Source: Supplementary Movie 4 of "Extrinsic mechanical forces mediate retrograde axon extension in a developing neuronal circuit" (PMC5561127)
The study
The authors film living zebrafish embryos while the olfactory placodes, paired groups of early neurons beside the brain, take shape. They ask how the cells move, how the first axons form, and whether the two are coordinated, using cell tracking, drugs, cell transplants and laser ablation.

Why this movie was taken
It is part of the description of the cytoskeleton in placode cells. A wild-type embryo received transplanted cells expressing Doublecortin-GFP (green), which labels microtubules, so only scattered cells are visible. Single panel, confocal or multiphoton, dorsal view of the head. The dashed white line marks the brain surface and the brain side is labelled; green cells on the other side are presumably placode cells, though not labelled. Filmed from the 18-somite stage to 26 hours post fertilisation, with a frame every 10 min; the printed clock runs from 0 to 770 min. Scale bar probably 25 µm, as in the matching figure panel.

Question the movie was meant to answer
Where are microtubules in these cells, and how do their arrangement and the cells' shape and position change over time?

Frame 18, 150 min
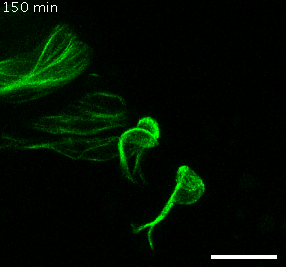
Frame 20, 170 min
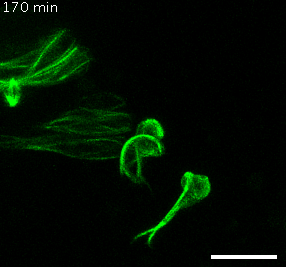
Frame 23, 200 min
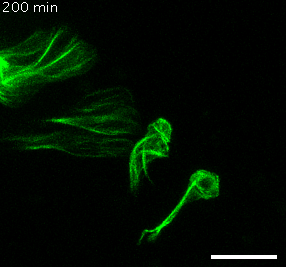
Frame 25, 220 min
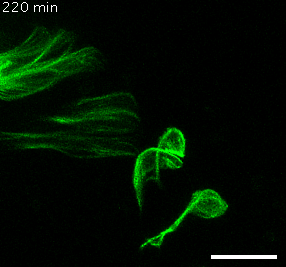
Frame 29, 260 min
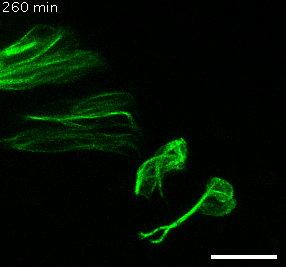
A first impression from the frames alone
Two-phase elongation: brief early tip advance, then lengthening by body displacement from a tip kept near the brain. Seen: the tip advances about 8 µm by 100 min. From 150 to 770 min, body-to-tip reach grows from about 28-30 to 46 µm (if the bar is 25 µm) while the tip stays near the brain surface and the body moves away. Slips (by 360 min), pivots (220, 590 min) and gains (390, 760 min) alternate. Known: retrograde extension is described in this placode. Inference: the hold is an intermittent clutch, not a permanent anchor, and begins only after a conventional tip-driven phase. That switch and the slipping are the less expected parts.

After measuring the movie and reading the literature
Nerve fibres lengthen as cell bodies move away
Two outer nose neurons lengthen their fibres mainly because the cell bodies move about 20 µm away from tips that stay beside the brain, as the authors already reported; an earlier tip-driven phase in these cells and a grip-and-slip mechanism are not shown.

Tests that would show anchoring, slipping or a clutch (3D tracking against brain landmarks, adhesion perturbation, recoil after cutting) cannot be run on this movie. What follows is movement, not mechanism.

In the early zebrafish nose, neurons form axons in an odd way: the cell body leaves and the tip stays. One of two labelled pairs in this embryo (the outer two cells) clearly does this. With the confirmed 25 µm bar, reach rises from 27.8±1.5 to 40.2±1.0 µm between frames 17-21 and 47-51. From frame 13 to 54 the body moves 20.0 µm laterally and the tip only 2.7 µm, the same way.

The inner pair speaks against a general rule. Its reach grew from 15.1 to 21.9 µm while its tip swung 12.5 µm medially and its body moved 3.4 µm; later gain was mainly body motion.

The outer pair's early tip-led phase fails. In frames 3-13 the tip moved 6.9 µm posteriorly and the body 6.2 µm; reach changed by about 1 µm. The cells and protrusions travelled together, which fits the paper's convergence, though that identity is inferred. Much early tip jitter is switching between two strands 7-10 µm apart.

The slip is one event: 4.5 µm laterally in frames 35-42. Brain texture and inner cells shift the same way by part or all of that, while the two bodies rearrange. Up to about 3 µm may remain.

The late gain is mixed. The centroid is biased as the upper body fades, yet the lower body's edge still gains distance from the tip, 43.2 to 51.5 µm, partly because the tip moves medially. The tip also slides about 18 µm anteriorly, while the brain drifts about 13 µm that way.

Movie 5 repeats body-led lengthening, 1 of 4 movies opened. Movies 8 and 11 cannot decide. After axon cutting, bodies still move laterally (Fig. 7, n=7 cells), so attachment is not needed for that movement.

The source states the sequence: contacts stabilise in the centre, then a second phase elongates processes as bodies leave (Figs 2d, 3c, 9a). I found no slip or clutch in the parts read. A later paper restates the sequence, and worm dendrites show a two-step relative.

Verdict: the solid part is already published; the outer pair's switch is mostly co-translation, and the clutch is untested. Tip repositioning is a small lead from two pairs in one embryo.

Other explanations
1) Tip-led lengthening before body-led. Outer pair, FOR: 6.9 µm posterior tip motion, more relative to the anteriorly drifting brain. AGAINST: the body makes almost the same move and reach changes about 1 µm. Likelihood 0.1 there. Inner pair, FOR: medial tip swing of 12.5 µm before a body-led stretch. AGAINST: mostly a swing from a posterior to a medial direction; two overlapping cells, switching tips. Likelihood 0.3 there; it would fit the paper's dynamic contacts that then stabilise.
2) Intermittent clutch or slip. FOR: one 4.5 µm lateral shift with a reach dip of about 3.5 µm, as two bodies rearrange and two tips come together. AGAINST: brain and inner cells shift the same way, centroid changes, no adhesion or force data. Likelihood 0.1-0.15 for real slip over 2 µm; cause unknown.
3) Tilt into the plane or Z loss. FOR: 2D projection; upper body fades late. AGAINST: both bodies visible through the 20 µm shift. Likelihood 0.1 for frames 18-54; about 0.4 as a contributor after frame 74, lowered because the lower-body edge test still shows a gain.
4) Whole-embryo drift. AGAINST: body and tip separate. It likely explains part of the anterior slide and the 'slip'.

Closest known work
Nearest: PMC5561127 (source, opened): same two-step movement and retrograde extension. Left as new: only the measured tip repositioning and one weak slip.
PMC11666240 (opened, passages): restates convergence then retrograde extension; occurs in laminin gamma1 mutants; corrects later growth cone tracks for tissue flexure.
PMC6400498 (opened, passages): C. elegans amphid dendrites extend in two steps, tips carried forward first with bodies nearly still, then bodies move from anchored tips. Different cell, process and animal.
PMC10875621, PMC6225807 (openings only): growth cone clutch; no olfactory retrograde extension in those openings. Monnot et al. 2022, cited in PMC11666240, was not found by search and not read.

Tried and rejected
First automatic track jumped to the inner pair at frame 36 and after 55; rebuilt with a hand-set separating line. Library phase correlation failed; replaced by FFT cross-correlation that recovered a known (4,3) px shift. Brain-edge threshold was erratic and dropped. Brain-corrected tip path not trusted: windows disagree by several px. Splices, frozen frames and saturation checked. My first reading that the late gain was mainly a centroid artefact was weakened by the lower-body edge test, and my first wording extended body-led growth too widely; the inner pair counts against that.

